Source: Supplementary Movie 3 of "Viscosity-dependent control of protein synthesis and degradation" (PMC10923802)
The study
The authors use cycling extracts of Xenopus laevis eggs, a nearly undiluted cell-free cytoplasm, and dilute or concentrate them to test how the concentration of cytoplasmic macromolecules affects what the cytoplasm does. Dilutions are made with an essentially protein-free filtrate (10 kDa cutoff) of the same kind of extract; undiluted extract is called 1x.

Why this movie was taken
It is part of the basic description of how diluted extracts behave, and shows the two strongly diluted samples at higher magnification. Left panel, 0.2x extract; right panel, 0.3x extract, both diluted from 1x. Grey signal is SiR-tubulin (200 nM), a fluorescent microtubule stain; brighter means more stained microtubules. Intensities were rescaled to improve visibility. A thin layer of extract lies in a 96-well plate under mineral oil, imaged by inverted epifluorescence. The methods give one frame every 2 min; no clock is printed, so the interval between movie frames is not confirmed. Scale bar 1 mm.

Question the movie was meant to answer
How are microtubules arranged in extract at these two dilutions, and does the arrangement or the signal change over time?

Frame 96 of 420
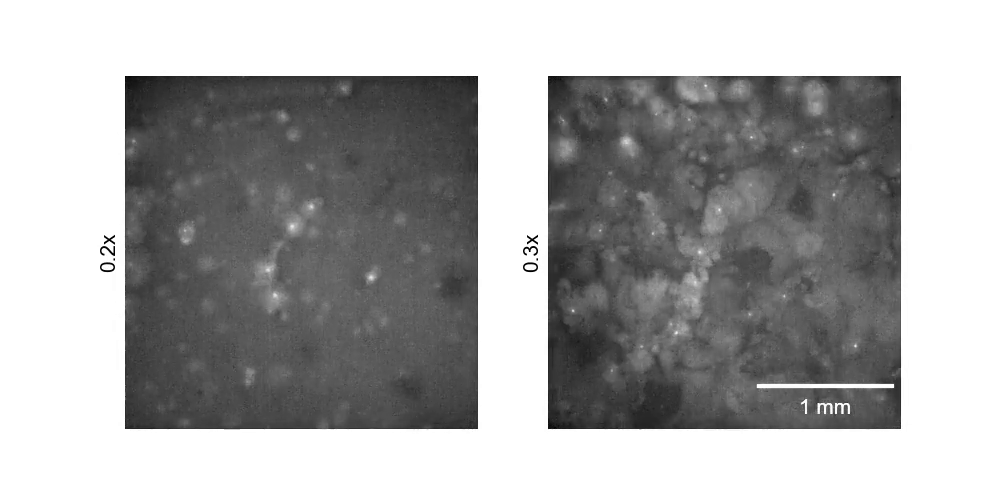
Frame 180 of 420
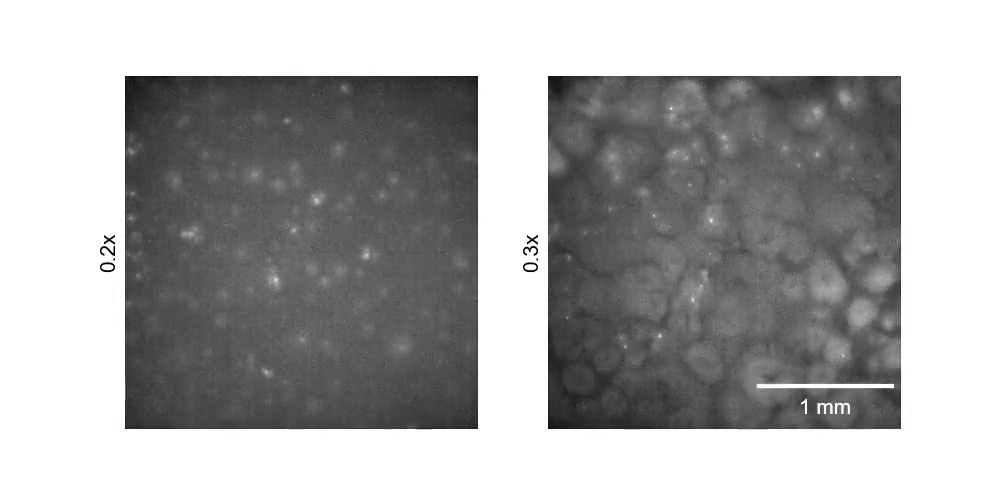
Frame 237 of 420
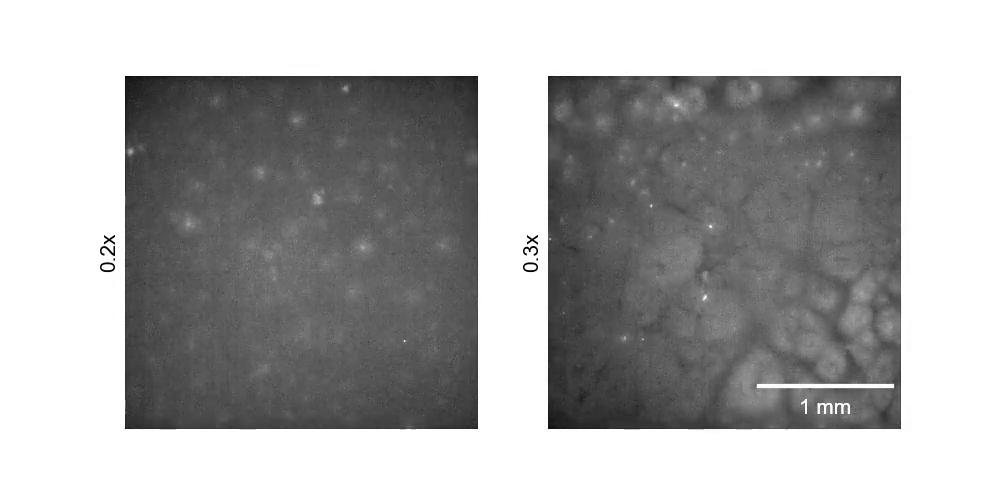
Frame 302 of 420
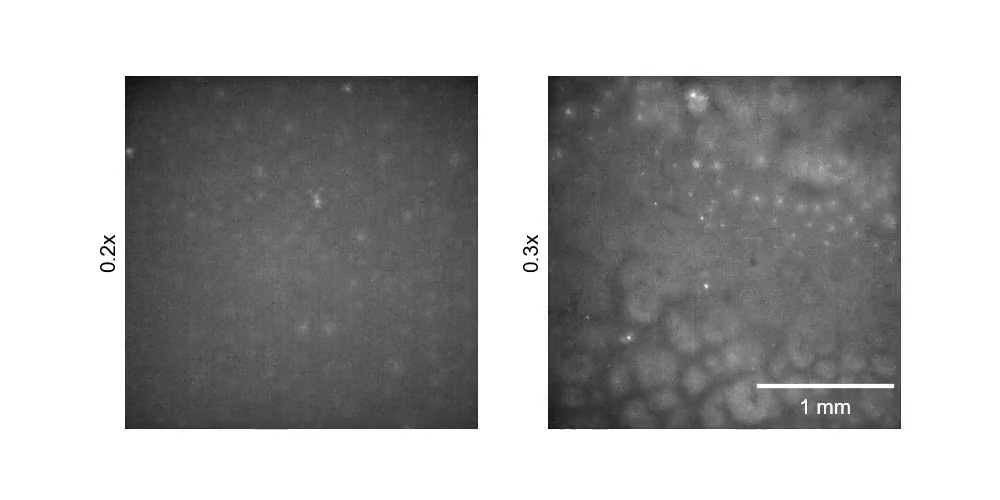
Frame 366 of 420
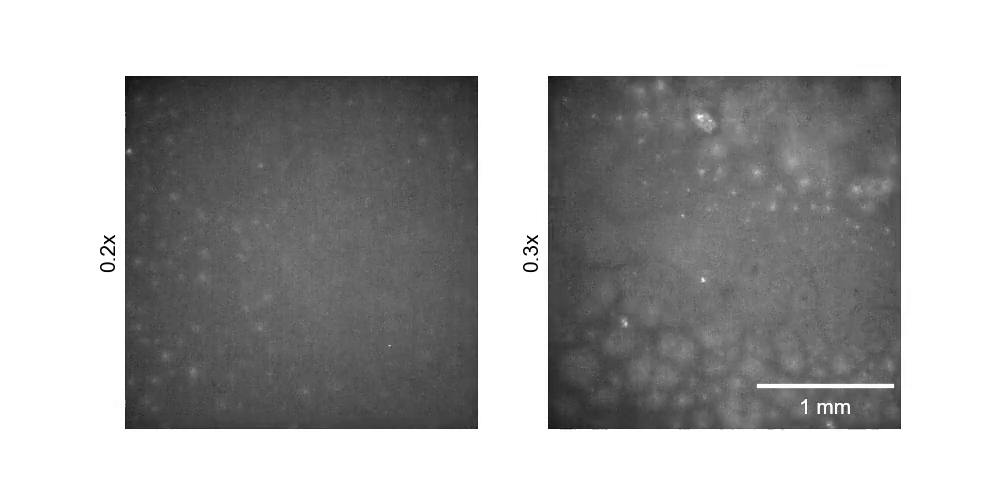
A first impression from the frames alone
Near-synchronous loss gives way to an ordered front that slows and then holds its speed. The notes put the microtubule-loss sweep at about 250 µm/min near frame 61, about 100 at frame 180 and about 90 at frame 237. From about frame 267 it stays at 65-75 µm/min. Late frames (302, 366, 396) show dissolved cytoplasm lying between old compartments below and new foci above. Phase differences between independent clocks can give any speed and should keep drifting. A plateau near the roughly 60 µm/min reported for mitotic waves in other egg extracts is what a switch from phase waves to self-propagating Cdk1 waves would give. It is notable that coupling would work at 0.3x cytoplasm. Cdk1 was not measured and this is one well.

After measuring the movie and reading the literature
Cell-cycle waves settle to a fixed speed
In one well of frog-egg cytoplasm diluted to 30%, microtubules first vanish within a short time across the view in each cell cycle, but after about ten hours they vanish as an ordered front that holds about 70 µm/min for the last four cycles, a kind of change already described for these extracts.

Each cycle the 0.3x extract loses its stained microtubules and regrows them; that this marks mitosis is inferred. The first reader said the loss is nearly simultaneous at first, then becomes a front that slows and holds its speed. In this one well the pixels agree. At 2 min per frame, whole-view speed falls from about 210 µm/min at frame 62 to 105 at 237 and 87 at 268, then stays at 68-71 for the last 4 of 12 cycles; regrowth gives 65-70.

The average hides the geometry. The top of the view already carries an 85-95 µm/min front early, while the lower part loses microtubules almost together. The right side reaches its final delay by about frame 180; left and bottom fall behind over two cycles, with periods of 66-74 min, then run at the common 64-65 min.

What is untested comes first: Cdk1 was not measured, no barrier was used, and there is no second 0.3x well. The best evidence for a self-propagating wave is that drift stops. Of 257 tiles that fell more than 8 min behind, 250 then kept their lag within 4 min for three cycles, where continued drift would have added about 20 min; in the last three cycles 81-84% of 427 local windows share 56-77 µm/min. Against it, 298 of 429 tiles also kept stable lags before the plateau, and a simulated fixed phase gradient passes my border-propagation test nearly as well as the data do. Late directions span only about 30 degrees. I put the trigger-wave account near 70%.

All 13 other wells analysed in Movies 1 and 2 become more steeply staggered after the first cycles, but only 3 clearly hold a value; two speed up again and two were still slowing. The 0.2x well has only a shallow gradient. So the steepening is common, and a plateau cannot be claimed for dilutions in general.

None of this is new in kind. The source paper notes that mitosis sweeps in spatial waves, without speeds or this transition. A companion paper reports near-synchronous mitosis turning into ordered waves of about 60 µm/min, nearly independent of dilution. Earlier work describes the concerted first mitosis, entrainment and slowing toward trigger waves. What remains is one regional map of the change at strong dilution in an open well.

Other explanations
Phase wave between uncoupled clocks: about 24%. FOR: stable lags in 298 of 429 tiles before the plateau; a static plane mimics the border test; one period disturbance in frames 237-302 followed by equal periods would give the same map. AGAINST: 250 of 257 drifting tiles stop together with a common local slowness close to the known wave limit.

Sweep waves from a lengthening cycle: may explain the early fast spread. FOR: period rose from 54-56 to 64-65 min and the dissolved phase from 14 to 20-22 min. A variant of the phase-to-trigger account, not separable here.

Physical gradient (temperature, edge, oil, flow): about 5%. FOR: front enters from one side. AGAINST: sources change, from top and left to top right. Not controlled.

Imaging or averaging artefact: about 1% for the plateau. Loss and regrowth agree, no duplicated frames, and the lower-resolution copy agrees. Averaging does exaggerate early near-synchrony.

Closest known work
Nearest: PMC11237086 (opened), same laboratory, dye and dilution strategy: mitosis 'tends to occur approximately synchronously at first and then transitions to spatially ordered waves, as previously noted'; 60.2 ± 3.2 µm/min; about 10% faster below 1x. Differs: thin tubes, added sperm, mainly buffer dilution. I could not read the lowest mitotic dilution in its Fig. 1g; very low concentrations are described for apoptotic waves.

PMC7755385 (opened): wells, nearly concerted first mitosis (called a phase wave), then constant-speed waves (65; mean 54 ± 13 µm/min) entraining slower regions. Differs: undiluted, sperm nuclei.

PMC7314552 (opened): waves initially faster, then slowing as period lengthens, 'consistent with a transition from sweep waves to trigger waves'. Differs: undiluted, nuclei added, tubes.

Puls et al. 2024 bioRxiv, 'Transition from phase waves to trigger waves': known only from a reference list; not found by search, not opened.

Left as new: one region-by-region map of the change at 0.3x in an open well.

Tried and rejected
Border-propagation test as proof of coupling: rejected after a static-plane simulation passed it nearly as well on the plateau. Frozen lag alone as proof: rejected, since 298 of 429 tiles were also stable earlier. Phase-gradient (Hilbert) slowness: inflated early values (12-16 against 10-12 min/mm), replaced by trough timing. First panel crop cut the top rows; fixed before measuring. Local values in cycles 62 and 95 are noisy (5-27 min/mm) and not used for the mechanism.

